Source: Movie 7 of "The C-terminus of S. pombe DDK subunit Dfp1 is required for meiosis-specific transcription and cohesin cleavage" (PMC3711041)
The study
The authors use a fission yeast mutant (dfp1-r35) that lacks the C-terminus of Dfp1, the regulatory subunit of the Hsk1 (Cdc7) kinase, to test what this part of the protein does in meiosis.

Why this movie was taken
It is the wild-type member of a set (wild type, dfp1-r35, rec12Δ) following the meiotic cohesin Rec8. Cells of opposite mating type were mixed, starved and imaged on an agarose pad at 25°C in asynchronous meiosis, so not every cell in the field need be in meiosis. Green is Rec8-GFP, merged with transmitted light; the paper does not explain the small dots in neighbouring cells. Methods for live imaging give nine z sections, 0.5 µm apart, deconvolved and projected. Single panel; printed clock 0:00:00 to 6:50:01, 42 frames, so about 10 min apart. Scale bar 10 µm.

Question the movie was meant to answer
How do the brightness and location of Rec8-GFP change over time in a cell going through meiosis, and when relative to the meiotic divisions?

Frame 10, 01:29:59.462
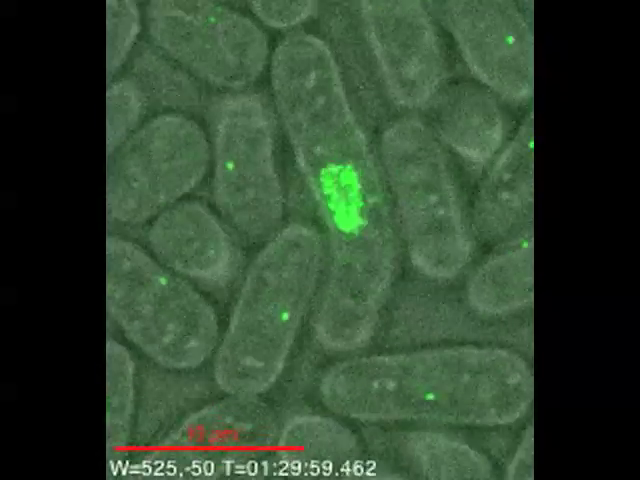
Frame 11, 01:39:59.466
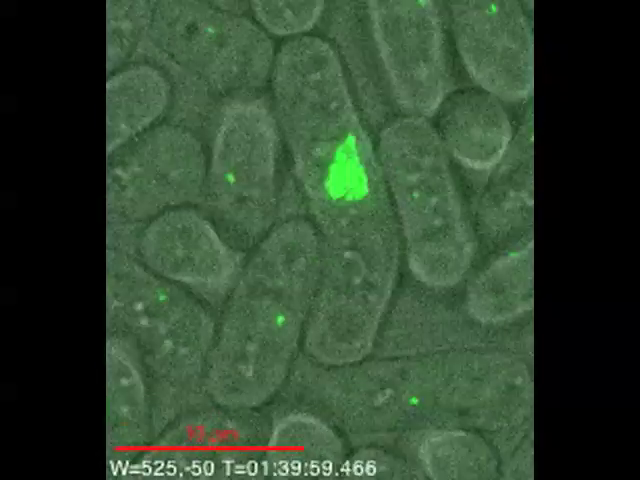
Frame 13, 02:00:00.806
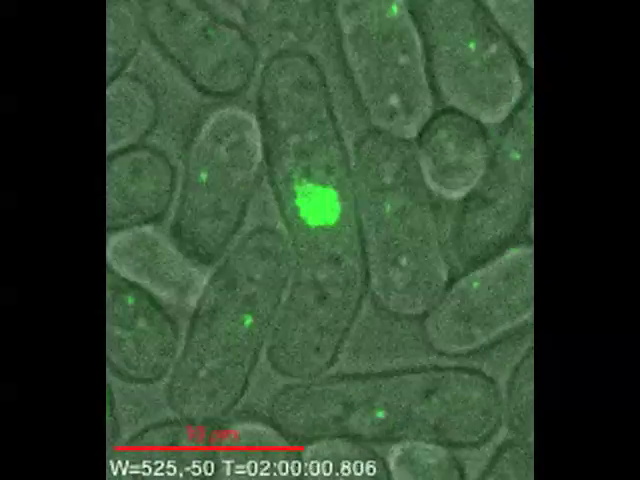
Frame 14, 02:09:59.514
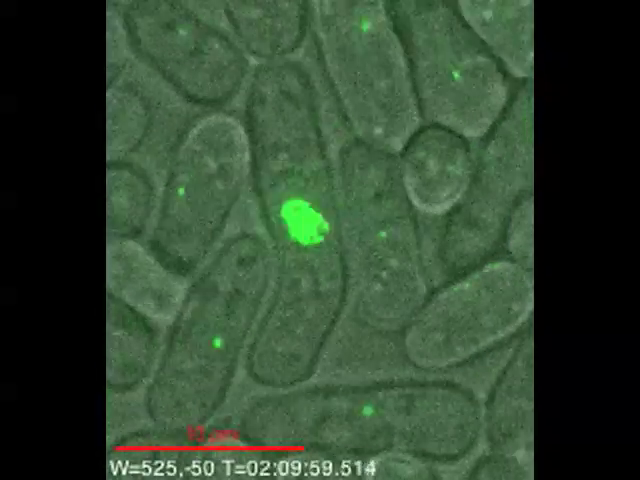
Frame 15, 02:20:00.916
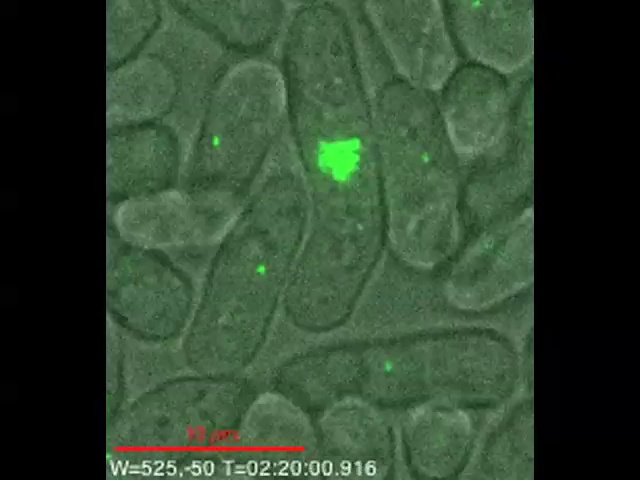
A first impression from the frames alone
Single Rec8-GFP dots may be lost as growing neighbours go into mitosis. Seen: three neighbours appear to lengthen and then lose their single dot at different times. By rough contact-sheet measurement, the horizontal cell grows from about 11 µm at 1:30 to about 14 µm by 2:50-4:20. Its dot is last clear at 4:20 and absent by 4:40, and from about 5:50 its place is taken by two cells with a boundary between them. The right neighbour loses its dot between 5:20 and 5:30, and a probable septum is faint at 6:20 and clear at 6:50. The lower left neighbour lengthens from about 9.5 to 13 µm and loses its dot between 5:40 and 6:10. The upper left neighbour seems to stay near 10-11 µm and keeps its dot to the end. Established: fission yeast elongate in interphase, divide near 14 µm, and cluster centromeres at the spindle pole body as one spot per interphase nucleus. Inference: these may be starved cells that loaded a little centromeric Rec8, resumed growth, carried it through interphase and lost it through separase at mitotic anaphase. The notes had one septum case; the horizontal cell may be a second, and the timing would make the unexplained dots cell-cycle regulated. Three cells are few, and focus drift can change apparent length and dot visibility.

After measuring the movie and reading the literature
Rec8 dot is gone before neighbouring yeast divide
In five unmated yeast cells that were seen to divide, a small long-lasting dot of the meiotic chromosome glue Rec8 had disappeared before the new dividing wall could be seen, although three other cells lost or faded their dot with no wall seen before the film ended.

No test here identifies the dot or the cause of its loss: there is no untagged control, spindle or centromere marker, or separase mutant. What can be tested is order. In 5 of 5 dot-bearing cells seen to divide (four wild type, one dfp1-r35), the dot was gone before a septum or boundary was visible. But of eight losses or fades followed, three had no later septum, so loss does not by itself predict division.

The bright object in the movie is a zygote; at least six neighbours at frame 10 show a dot. The horizontal cell's dot is present at 4:20 and gone at 4:30; 80-90 minutes later a boundary appears about 1 um from its old position and both halves round up at that fixed place. This is division, not overlap. The right neighbour's dot falls from 52 to 0 between 5:20 and 5:30, with a clear septum at 6:50. Two cells at the top also lose a dot and then show a septum or boundary, one near the image edge and one after gradual fading.

The lower-left cell reaches about 13 um, stops lengthening and loses its spreading dot, but shows no septum by the end. A lower-right patch and a second s9 cell also fade without a septum. The upper-left cell keeps a fading dot and does not divide, although it too grew, contrary to the reader.

The clearest sequence is one dfp1-r35 cell: the dot elongates, scatters, is gone ten minutes later, and a septum follows within about half an hour. This resembles centromeres unclustering on a spindle before cohesin is removed, which is inference. The rec12-deletion movie cannot test it.

Bleaching and focus cause fading and flicker, and could explain some losses. They explain less well the sudden, permanent, asynchronous ones beside persisting dots. Turnover during growth, and non-Rec8 fluorescence, are not excluded.

The source paper scores zygotes only; Fig. 6A includes uncommented neighbour dots and confirms the genotype. The nearest paper opened, PMC13342872, shows Rec8 foci in haploid gametes and damage when unfused Rec8-positive gametes re-enter mitosis. The passages read do not time Rec8 loss against septation; its movies were not opened. What remains new is that order in five cells: a modest new case of known biology, not a mechanism.

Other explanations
1. Focus drift or bleaching (0.2). For: general fading, dropouts in the upper-left cell, gradual top-right loss, three losses without a septum. Against: permanent asynchronous losses while the upper-left dot remains; right cell 52 to 0 in one interval; a bottom-edge dot in s9 outlasts the dividing cell's dot.
2. Dot is not Rec8 (autofluorescence, granule or pole body) (0.2). For: no untagged control; a 2026 paper reports dot-like background. Against: one compact dot per cell, absent by division; a pole-body signal should become two; few such dots in the rec12-deletion movie, but its display scaling is unknown.
3. Horizontal pair are two overlapping cells (0.07). Against: continuous outline to frame 35, then a split at one fixed place with rounding ends.
4. Turnover of Rec8 with renewed growth, not tied to mitosis (0.2). For: gradual fades, losses without septum. Against: long persistence in growing cells; sudden loss in the right and horizontal cells; upper-left grew about as long as the right cell and kept its dot.
5. Dispersal without cleavage. Not excluded.

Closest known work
Nearest opened: PMC13342872 (PNAS 2026; passages and a long section). Haploid gametes induce Rec8-sfGFP before fusion with foci consistent with centromeres; Rec8-positive gametes that fail to fuse and re-enter mitosis have more lysis, arrest and mis-segregation. Same: Rec8 foci in unmated cells that return to mitosis. Differs: the legend shows Rec8 only at the time-lapse onset, and the passages read do not time its loss against septation. Its supplementary movies were not opened. Left as new: the order, dot absent before septum, in five cells.
PMC3711041 (source, opened): Rec8 focus loss in meiosis only.
PMC5807050 (abstract only): Mmi1 prevents mistimed meiotic proteins in mitotic cells.
PMC2994640 (abstract only): Rec8 phosphorylation and separase cleavage in meiosis.
From memory, unverified and not found by search: ectopic Rec8 in fission yeast mitosis, about 2003-2004, removed at anaphase. If right, the mechanism is already known.

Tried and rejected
Global display or bleaching step: none. Overlapping cells for the horizontal pair: rejected. Growth alone as predictor: rejected, the upper-left cell also grew. rec12-deletion movie as replicate: not usable. LacI movie as control: different tag. Automatic tracking jumped for lower left (frames 13, 15, 20) and top right (11, 20); stretches near loss were checked by eye. A blind count of all dots and all septa was not done, so no association statistic is claimed.

